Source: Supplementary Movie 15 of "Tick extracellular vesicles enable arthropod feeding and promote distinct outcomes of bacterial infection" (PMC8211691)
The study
The authors collect extracellular vesicles, small membrane-bound particles released by cells, from tick cell lines, salivary glands and saliva. They study the vesicles' contents, and their role in tick feeding and in bacterial infection of mammals.

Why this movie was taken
It is a nanoparticle tracking analysis recording of vesicles purified from uninfected DAE100 cells, a line derived from Dermacentor andersoni embryos. It is the control for a matching recording from DAE100 cells infected with Francisella tularensis. Vesicles were collected from vesicle-depleted culture medium by stepwise centrifugation, 0.22 µm filtration and ultracentrifugation, then resuspended in PBS. No cells are filmed, only the purified suspension, in a NanoSight instrument (LM10 or NS300). The method records light scattered by particles in liquid, and software follows individual particles to estimate size and concentration. No fluorescent marker is described for these recordings. Single greyscale panel, 640 by 480 pixels; no clock or scale bar is visible in the frames supplied, and frame interval and scale are not stated.

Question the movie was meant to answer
How many particles, and of what sizes, are in the vesicle preparation from uninfected cells, for comparison with infected ones?

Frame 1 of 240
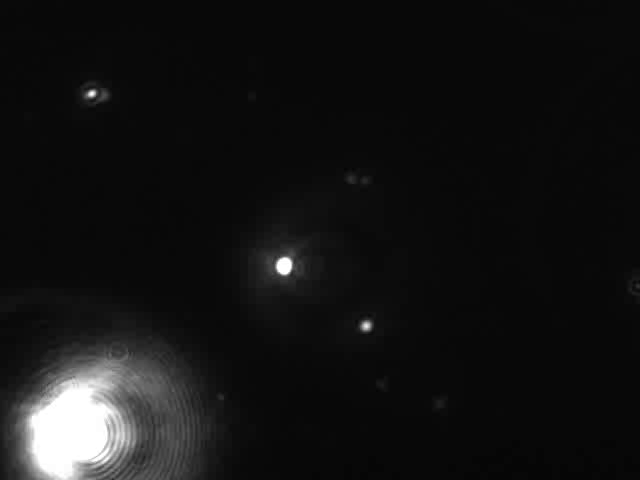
Vesicles shed by uninfected DAE100 tick cells are suspended here in PBS, away from the cells that made them. Animal cells generally release such vesicles in two ways: multivesicular endosomes fuse with the plasma membrane and free exosomes, or the plasma membrane itself buds outward. Either way, a lipid bilayer encloses protein and RNA cargo that can reach other cells, and in ticks possibly the host's skin. In suspension the vesicles have no motor; water molecules jostle them, and smaller ones diffuse faster. Tracking those steps gives a hydrodynamic diameter, and counting the tracks gives concentration, the baseline against which Francisella-infected cells will be compared.

The suspension looks sparse in this first frame, with only about ten separate scatterers, including a close pair of faint ones. For particles much smaller than the wavelength, scattering rises roughly with the sixth power of diameter, so the dim spots are the likeliest small vesicles, although focus also alters brightness. The saturated, ring-surrounded object is too bright to be a typical single vesicle after 0.22 µm filtration; it is probably an aggregate formed during pelleting, or a contaminant. Scattering alone cannot separate vesicles from protein clumps, and one still shows no diffusion, so sizes remain unknown.

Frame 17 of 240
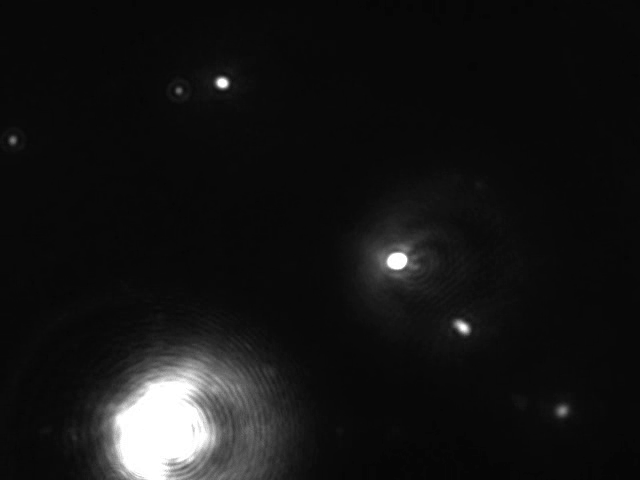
The suspended particles are now being carried by the liquid: nearly all of them, including the saturated object, shift the same way by roughly a fifth of the field width or less. A shared direction means bulk flow, from a pump or convection, not vesicle activity. One particle enters from upstream, so more of the sample is being counted.

Thermal jostling shows in the differences between paths. The touching upstream pair separates to about three times its original spacing, so these were probably independent particles overlapping in projection. Some of that spread could be shear, because liquid at different depths flows at different speeds; the ring-surrounded, defocused partner lags. Tracking must remove the drift, or it would inflate diffusion and make vesicles look too small.

The other partner brightens greatly, and a faint downstream particle dims and recovers, probably through changes in depth or, if irregular, tumbling. This weakens my earlier link between dimness and small size.

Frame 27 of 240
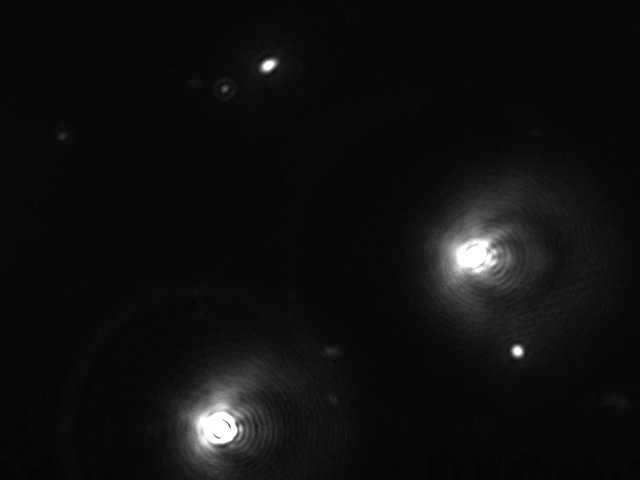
The flow still carries every particle the same way, but diffusion is now easier to read across the flow. Two compact scatterers stray in opposite directions, by roughly a third to two fifths of their downstream advance, while the saturated object stays on its line, as expected if smaller particles are buffeted more. The separated pair keeps nearly the same spacing along the flow and gains distance only across it, which weakens my shear explanation.

The central particle advances about 12% of the field width against 7 to 10% for the others, and gains brightness and rings. Random steps alone scatter a ten-frame advance by about 2%, and uneven glare can shift its apparent centre, so a faster layer of liquid is possible but not shown. It may be a second aggregate or oversized vesicle, though brightness cannot decide. The saturated object's scattering fluctuates but falls overall, through changing depth or tumbling.

Faint particles, probably small vesicles, become detectable near its shrinking glare, while a downstream one fades almost from view. Aggregates and depth can therefore bias the count against the smallest vesicles.

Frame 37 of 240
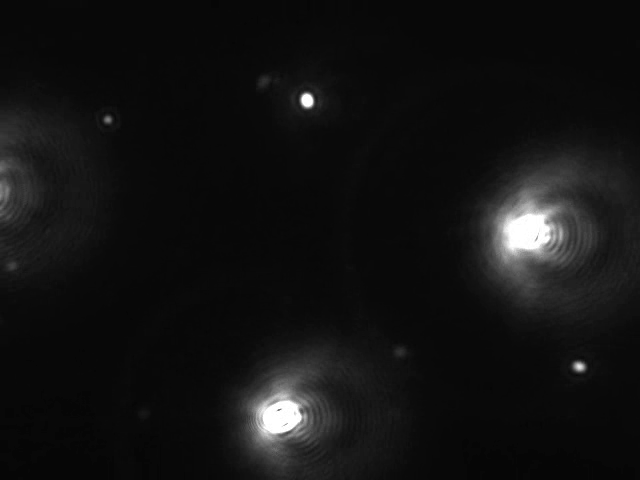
The flow keeps carrying the suspension in the same direction, with most particles advancing by about 6 to 11% of the field width, while Brownian kicks scatter them in both directions across it. The compact particle far upstream of the second saturated object strays almost as far sideways as it advances. Its spot stretches along changing axes, probably blurred by jostling during each exposure rather than showing vesicle shape.

The second saturated object now advances slightly less than the first, so its earlier lead did not last. It also strays farther sideways than a compact particle beside it, so bright scatter need not mean slow diffusion, though single displacements are noisy.

The first saturated object flares and dims within a few frames. Tumbling of an irregular aggregate or random excursions in depth could both do this. A third ring-surrounded scatterer enters from upstream, so such objects recur; since filtration came before pelleting, vesicles may have clumped afterwards, but contaminants remain possible. Meanwhile, the small ringed particle fades almost from view as an initially fainter neighbour closes in from upstream, brightens and outshines it without passing it. Opposite changes in such close neighbours point to depth, which can interrupt tracks.

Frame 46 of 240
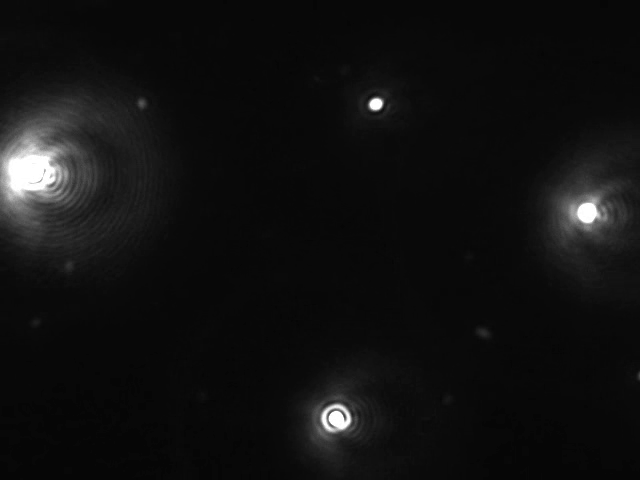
The suspension keeps flowing the same way, but the spread among particles has widened: one faint scatterer advances about 13% of the field width, the small ringed particle about 5%. Diffusion and depth-dependent flow could both contribute, and one displacement cannot separate them. Two of the saturated objects stray across the flow about as far as these dim particles. If that is Brownian motion, they may be smaller than their glare implies; local cross-flow is the alternative.

The glare changes independently in each object. The recently entered one brightens even after its core is in view, the leading one shrinks late to a compact core, and the middle one dims early, leaving a fluctuating ring. Opposite trends rule out a change in laser power alone. The sustained declines suggest movement through the beam or focus, on top of any tumbling.

The faint neighbour of the bright compact particle nearly vanishes without leaving the field, probably by drifting out of the lit, focused layer. Such losses shorten tracks and make small-vesicle sizes less certain.

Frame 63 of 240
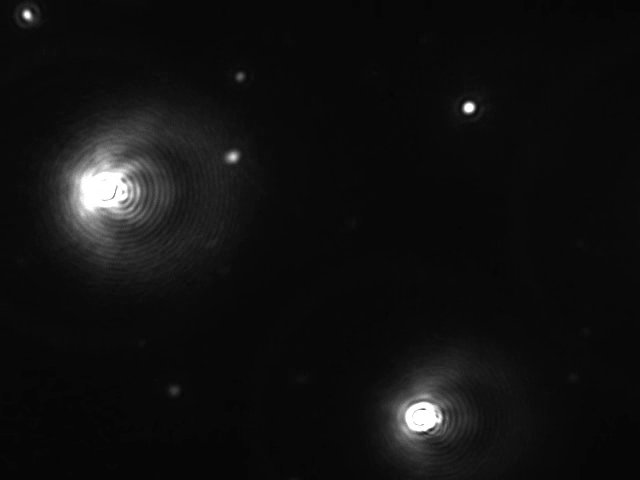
The flow now exchanges particles through depth as well as along the stream. A scatterer just downstream of the large glaring object was undetectable before; it appears mid-field as a diffuse smudge and within about six frames sharpens into a bright spot, advancing at roughly its neighbours' speed. It probably diffused into the lit, focused layer. Another faint particle emerges lower in the suspension, while two near the glaring object fade almost from view. Counting therefore samples a thin layer with leaky faces, so the number seen at once fluctuates even if concentration is constant. One saturated object exits downstream and a ringed particle enters upstream.

The glaring object swells and shrinks severalfold, each swing lasting a few frames, while the compact bright particle stays steady. That excludes a shared change in laser power but does not separate the two local causes: a tumbling, non-spherical aggregate, or a body wandering in depth, as the newcomer appears to have done. If it is an aggregate, the diffusion-based diameter would be that of an equivalent sphere, not of one vesicle.

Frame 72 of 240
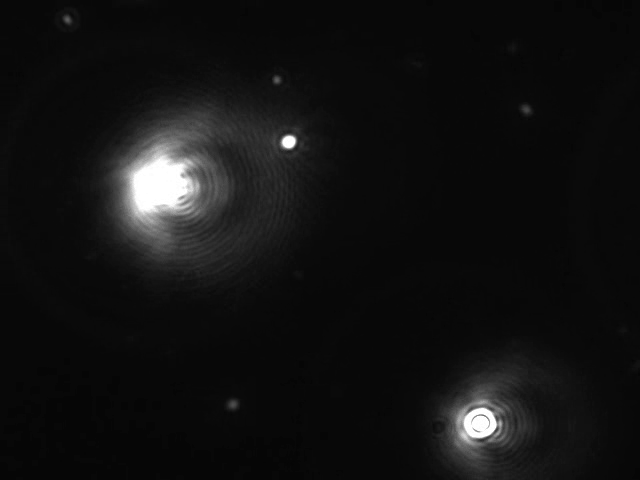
The vesicle suspension keeps trading particles through its lit, focused layer while the flow carries it on. The newcomer beside the glaring object continues brightening to saturation. The compact bright particle downstream smears along a bent path, as if jostled during one exposure, and then stays dim. It was my steady reference last time, so its steadiness was temporary. Opposite changes in two compact particles argue against a laser change and favour depth exchange.

Most bright particles advance about 9% of the field width, but the two nearest the upstream upper edge advance only about 6%. They may share a slower layer, though diffusion could also hold them back. The newcomer and a dim particle stray in opposite directions across the flow by about a quarter of their advance, so brightness again fails to predict mobility.

Both glaring objects dim and recover at different moments, consistent with tumbling. The dark disc left behind the lower one stays fixed despite the flow, so it is probably an optical mark, not a shed vesicle.

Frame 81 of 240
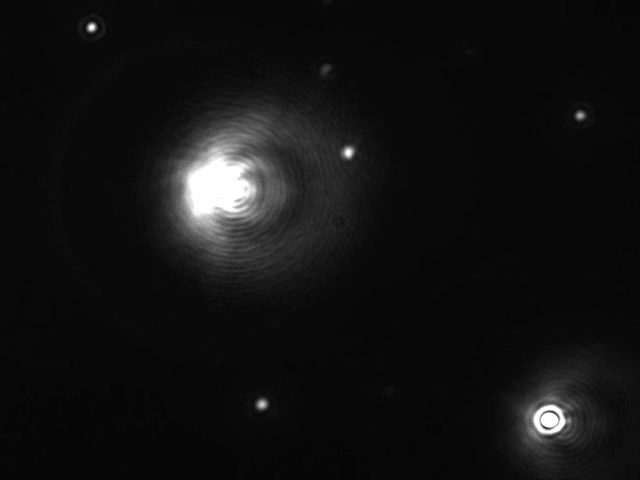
Brownian motion now shows best in the dim particle beside the glaring object's bright neighbour: it nearly stalls while its neighbours flow on, fades, then reappears displaced both downstream and across the flow. If this is one particle throughout, such large, irregular steps are what a small vesicle would make. The bright neighbour turns more gradually, although both end up equally far sideways, so the full sequence of steps tells more about size than the start-to-end displacement I relied on earlier.

The ringed particle at the upstream upper edge lags again, advancing about 4% of the field width against 8 to 11% for most others. A compact scatterer on the opposite side of the stream lags similarly. Random steps in this suspension scatter a nine-frame advance by about 2% of the field width, so the ringed particle's lag is large but not beyond chance among several particles, and a slower layer of liquid is not required.

The ringed particle brightens while the neighbour loses its saturation, reversing its earlier rise; both probably shifted in focus or illumination.

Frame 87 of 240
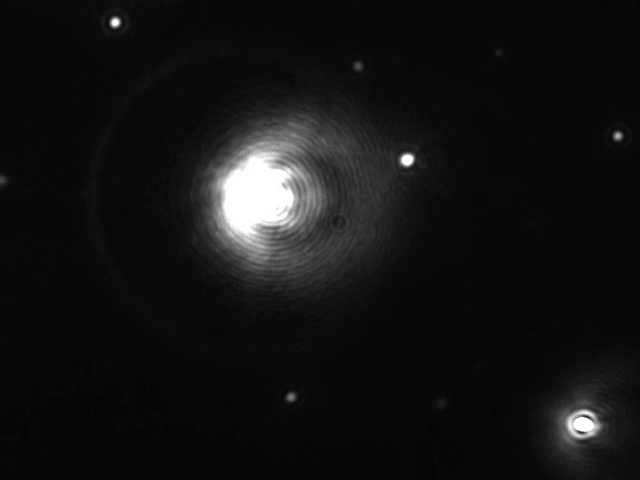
The suspension keeps flowing the same way, but two particles now clearly outrun it. The glaring object's bright neighbour advances about 9% of the field width and a faint scatterer well below it about 8%, while most others move 4 to 6%. The bright neighbour gains at nearly every step rather than in one jump, yet six random steps here scatter an advance by about 1.5%, so a run of favourable kicks could do this as well as faster liquid. It also brightens back to saturation, suggesting a move into focus or stronger light.

Diffusion shows better in the particle furthest downstream, which strays across the flow by over half its advance, in uneven steps. The ringed particle at the upstream upper edge still lags, but only slightly, and the compact scatterer opposite nearly keeps pace, as expected if their earlier lag was mostly chance.

The lower saturated object alternates between ringed, elongated and compact forms, through tumbling or changing depth. Another particle enters from upstream.

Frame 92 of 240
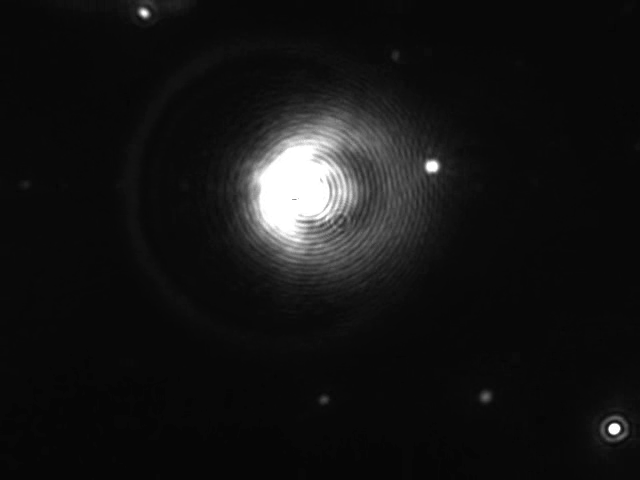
Brownian motion now reorders the drifting suspension, and last interval's two fastest particles part company. The glaring object's bright neighbour drops to about 4% of the field width, while the glaring object advances about 6% and closes on it. A lead that disappears within five frames is what uncorrelated kicks produce. The neighbour also turns sideways late in the interval.

The faint scatterer low in the stream still covers about 7%, but mostly in its first three steps; it slows as it sharpens into a clear spot. A small particle just upstream does the reverse, barely moving at first, then speeding up while dimming. These paired changes could reflect exchange between liquid layers of different speed and focus, but diffusion explains them as simply, since a five-frame advance scatters by more than 1% of the field width.

The compact particle near the downstream edge dims abruptly before leaving, probably by moving out of the lit, focused layer, which would cut its track short. The lower saturated object swells, then shrinks to a ringed core, consistent with tumbling or depth change.

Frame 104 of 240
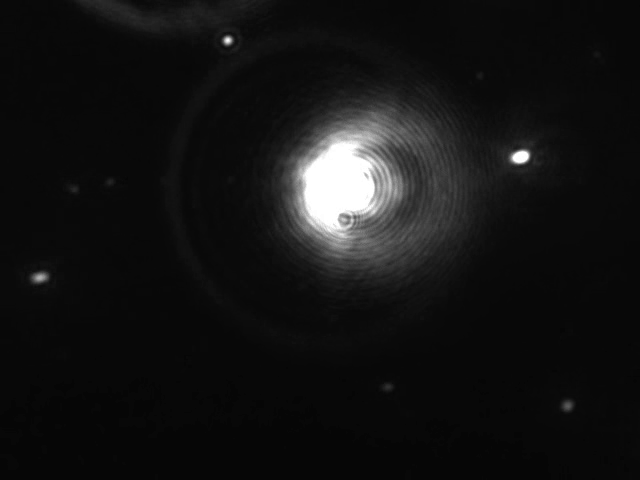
The flow now carries small particles faster than the glaring object: most small ones advance about 10 to 14% of the field width, while its outer ring advances only 6 to 7%. Because this lag accumulates steadily, a slower liquid layer is likelier than Brownian chance. The object's strong defocus supports a different depth, although it kept pace last interval, so its depth may have changed. The lower saturated object also lags before leaving downstream.

Diffusion shows in the bright neighbour, which nearly pauses midway, resumes, and swings first one way and then back across the flow. The ringed particle near the upstream edge strays sideways early, then runs almost straight. It no longer lags, so its earlier slowness was not a lasting property.

Two faint particles nearly overlap, then separate, suggesting a projected crossing rather than a bound pair; such crossings can swap track identities. A compact particle enters and brightens, while a broad defocused ring edges in, probably from another large scatterer.

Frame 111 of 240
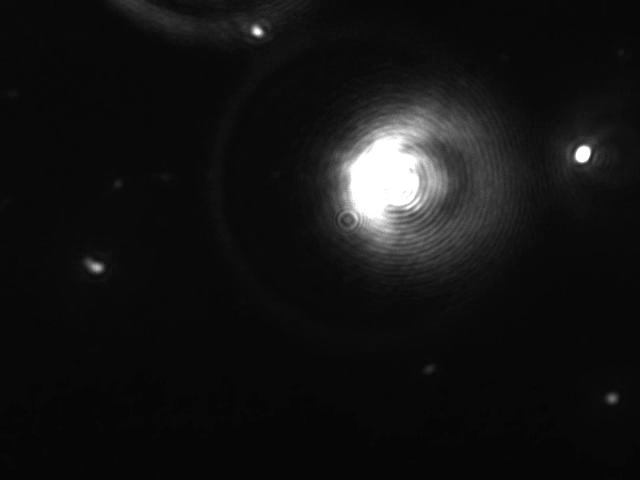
The liquid now carries the vesicle suspension slightly across the main stream as well as along it: every trackable particle, bright or dim, ends up displaced toward the same side, by about 1% of the field width on average. Independent Brownian steps should not often agree like this, so part of the sideways motion is probably bulk flow. Raw sideways distance over this stretch would therefore overstate diffusion.

Diffusion remains visible in step-to-step differences. The ringed particle near the upstream edge first strays against the shared cross-flow, reverses, then nearly stalls; the bright neighbour also almost stops in the last step. The compact upstream particle is round, then briefly two-lobed, which fits jostling during an exposure better than a permanent doublet.

The glaring object advances about 7% of the field width, matching two dim lower particles, so its previous lag was not a lasting slow layer. Four particles along the upper side, of very different brightness, advance only 4 to 6%. That hints at slower liquid there, but the shortfall is within what seven random steps give.

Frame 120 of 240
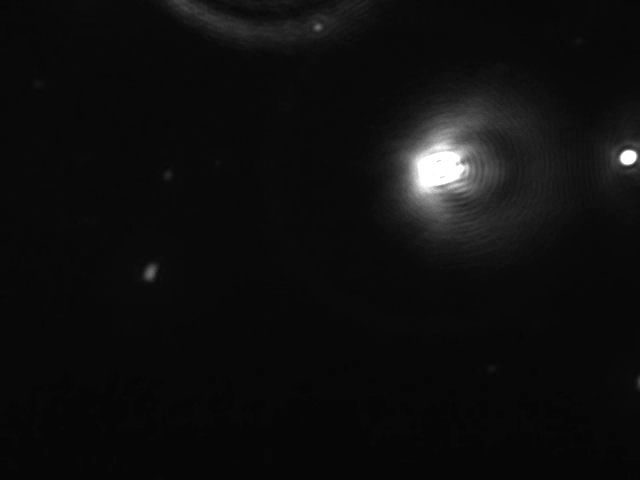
Thermal motion again separates particles across the flow while the liquid carries the suspension along it. Several faint particles and the glaring object drift toward the upper edge, but the compact upstream particle and the bright neighbour stray slightly the other way, so any shared cross-flow no longer dominates all paths. The ringed particle and the glaring object now advance 8 to 9% of the field width, matching the compact one, so the hint of slower liquid along the upper side does not strengthen.

The compact particle goes from two-lobed to round, then elongates along a different axis; jostling remains likely, though a tumbling doublet is possible.

The glaring object's scatter collapses abruptly midway and then partly recovers around a blocky core, while the ringed particle dims over the same frames. The nearly steady faint ones argue against a uniform laser drop, so tumbling and depth changes probably contribute. The small dark ring stays put and vanishes as the glare moves off it, supporting an optical mark.

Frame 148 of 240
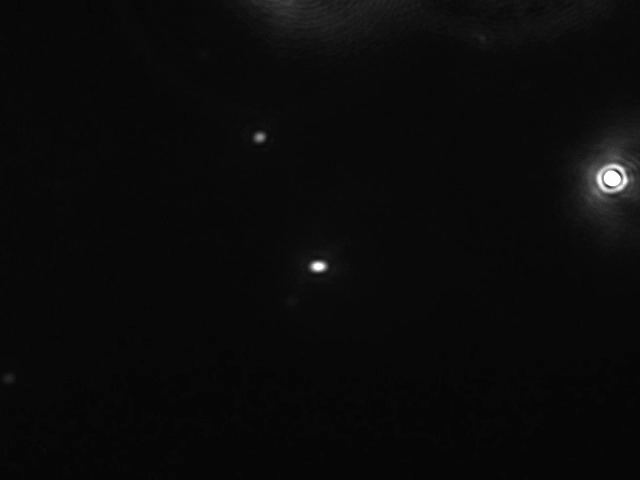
Bulk flow now dominates the suspension's longer paths, with Brownian motion roughening the steps. The glaring object, the compact particle and a faint one near the upper edge all advance 26 to 27% of the field width, despite very different brightness. The flow has carried particles at close to 0.9% of the field width per frame since the start, and random steps of about 0.6% per frame account for most of the brief leads and lags seen until now; lasting differences between layers must be small.

The compact particle advances quickly, nearly stalls, resumes, and wanders across the flow and back. The glaring object moves more evenly, which fits slower diffusion of a larger body, although its blurred centre is harder to locate.

The compact particle brightens strongly while a faint one above it emerges mid-field, and another appears below and fades, consistent with exchange through the lit, focused layer. Meanwhile, the glaring object contracts to a round, ringed core and stays compact while its halo partly recovers. That favours a change in focus or illumination over tumbling alone, so I can be less sure it is irregular.

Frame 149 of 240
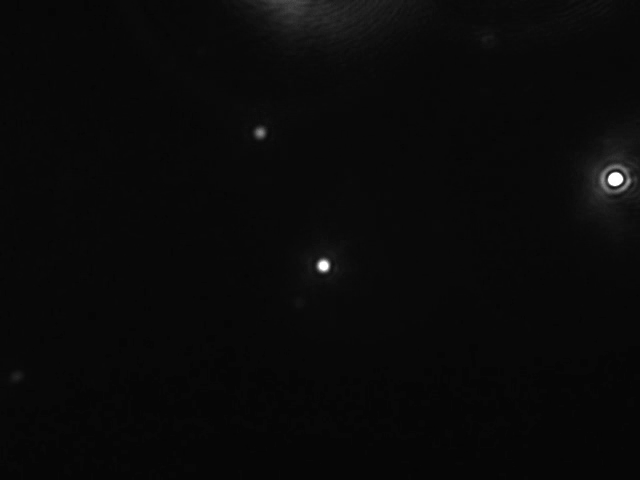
The suspension advances by only a single step, which shows how Brownian kicks compare with the flow. The dim particle upstream of the compact bright one makes almost no downstream progress and shifts about 0.7% of the field width across the stream, while most others, including the faint neighbour below the compact particle, move about 0.8 to 1.3% downstream. Thermal motion probably cancelled the drift for that particle during this step. The glaring object advances only about 0.5%, but one step cannot reveal its diffusion coefficient or size.

The compact particle changes from elongated along the flow to round in one frame, again fitting jostling during an exposure better than a fixed vesicle shape, although a rapidly rotating doublet is not excluded.

The glaring object's ring and halo dim while its core stays saturated, no more than its usual fluctuation. No particle clearly enters or leaves, so the visible count is unchanged.

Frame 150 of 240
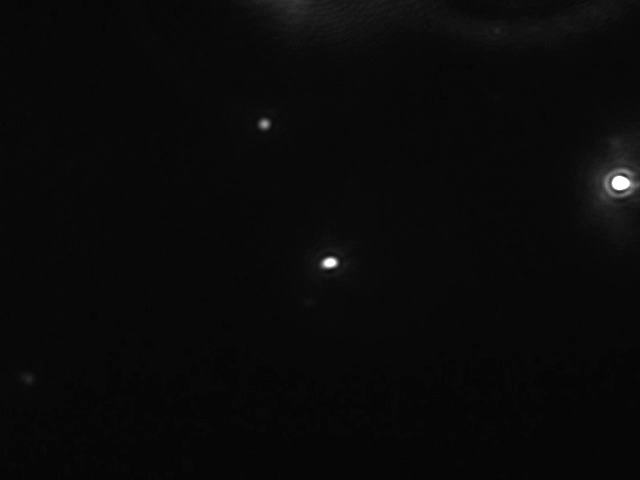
Brownian motion dominates this single step for the dim particle upstream of the compact bright one. It moves about 1.4% of the field width across the stream but only 0.7% along it, after barely advancing in the previous step. A faint particle near the upper edge strays similarly, while the glaring object shifts about 0.5% the other way. These opposed paths fit independent jostling, although local cross-flow could contribute to the first two. The compact particle strays no more than the glaring object here, but one step cannot rank them; over its long path so far, the glaring object's sideways wandering grew only about a third as fast as that of the small particles, as a larger body's should.

The compact particle becomes oval again, and the glaring object's saturated core lengthens downstream, while the dim particle stays round. Uniform flow blur therefore seems insufficient; jostling during the exposure or rotation probably contributes, with saturation exaggerating the shape. No particle clearly enters or leaves.

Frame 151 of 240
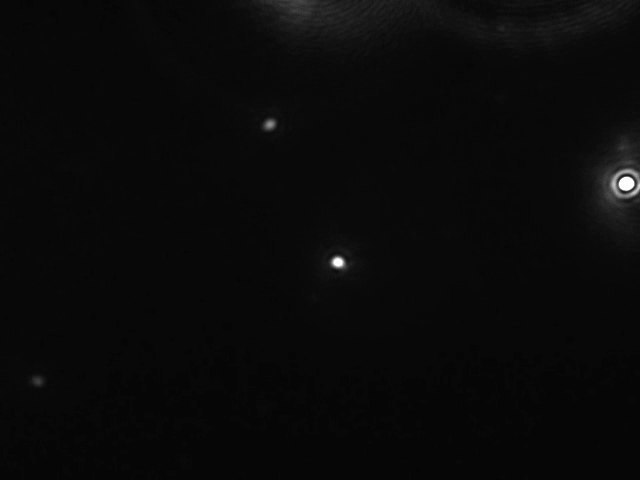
Brownian motion loses its directional bias in the dim particle upstream of the compact bright one: after its large sideways step, it moves about 0.8% of the field width downstream and hardly at all across the flow. That abrupt change favours random kicks over the local cross-flow I left open, although one more step cannot exclude it. The far-upstream faint particle advances most, about 1.6%, while the compact particle covers about 1.3% and the glaring object 0.9%. The faint neighbour below the compact particle shifts toward the upper edge, opposite to the far-upstream one, as independent jostling would produce.

The compact particle and the glaring object's core become round just as the dim particle turns slightly oval. This reversal shows that no outline is stable, and again fits motion during the exposure, although rotation remains possible. The faint neighbour is barely detectable, so its track could soon break. No particle clearly enters or leaves.

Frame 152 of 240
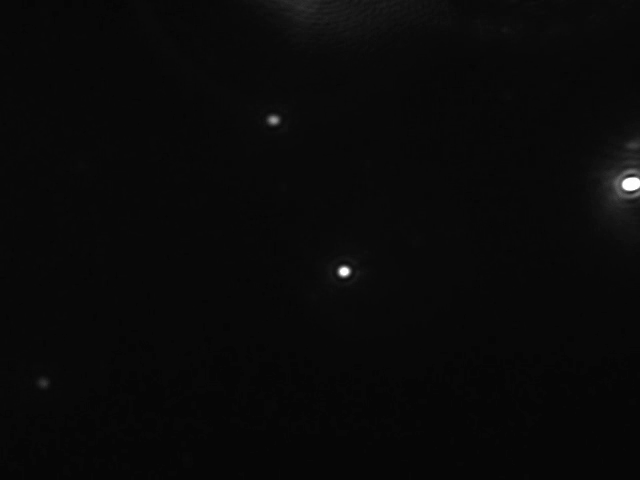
Brownian motion now gives the compact bright particle the largest kick: it moves about 1.4% of the field width across the stream while advancing only 1.0%. The dim particle upstream strays the opposite way, by about 0.7%, and advances 0.6%. The glaring object and the far-upstream faint particle advance about 0.7 to 0.9% and hardly stray. Opposite sideways steps fit independent jostling better than a shared cross-flow, and the larger one belongs to the brighter particle, so a single step still cannot rank vesicles by size.

The compact particle stays round despite this step, while the dim one, moving less, turns slightly oval. Much of a step can fall between exposures, so one outline proves little. Over the recording so far, though, elongated spots point along their particle's own motion far more often than chance would allow, so jostling during the exposure is the main cause of changing outlines; rotation or focus may still contribute.

The glaring object's halo reaches the downstream edge, so its track will soon be cut off. The faint neighbour below the compact particle is almost lost, probably leaving the lit, focused layer.

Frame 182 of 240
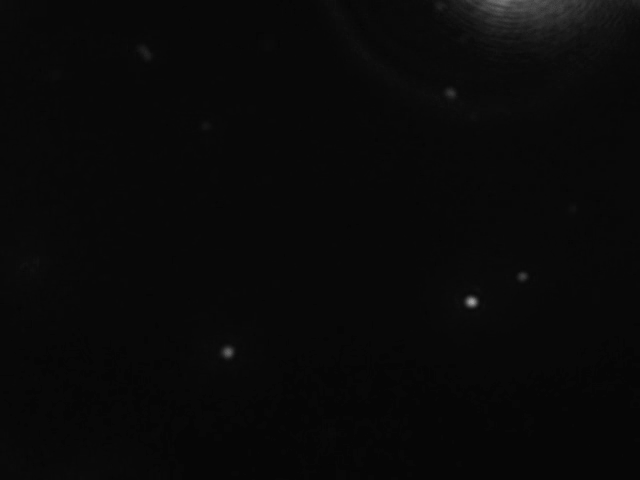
The flow still carries the vesicle suspension as a whole, but depth exchange has reversed which particle is easiest to detect. I was wrong to expect the faint neighbour of the compact particle to leave the lit, focused layer: it brightens within about ten frames and ends up outshining the compact particle, which fades. Such opposite changes again caution against ranking vesicle size by brightness.

Most well-tracked particles advance 28 to 29% of the field width, close to the outer ring beside the upper edge, which supports bulk flow. The neighbour covers about 25%, having nearly stalled in the last five frames while the compact particle pulled ahead. A late pause fits Brownian motion, though a local flow difference is possible.

The glaring object exits, ending its track. New scatterers appear upstream, one turning from round to elongated, as jostling during exposure or rotation would produce. A faint downstream particle emerges mid-field, so the visible population keeps turning over without implying vesicle release.

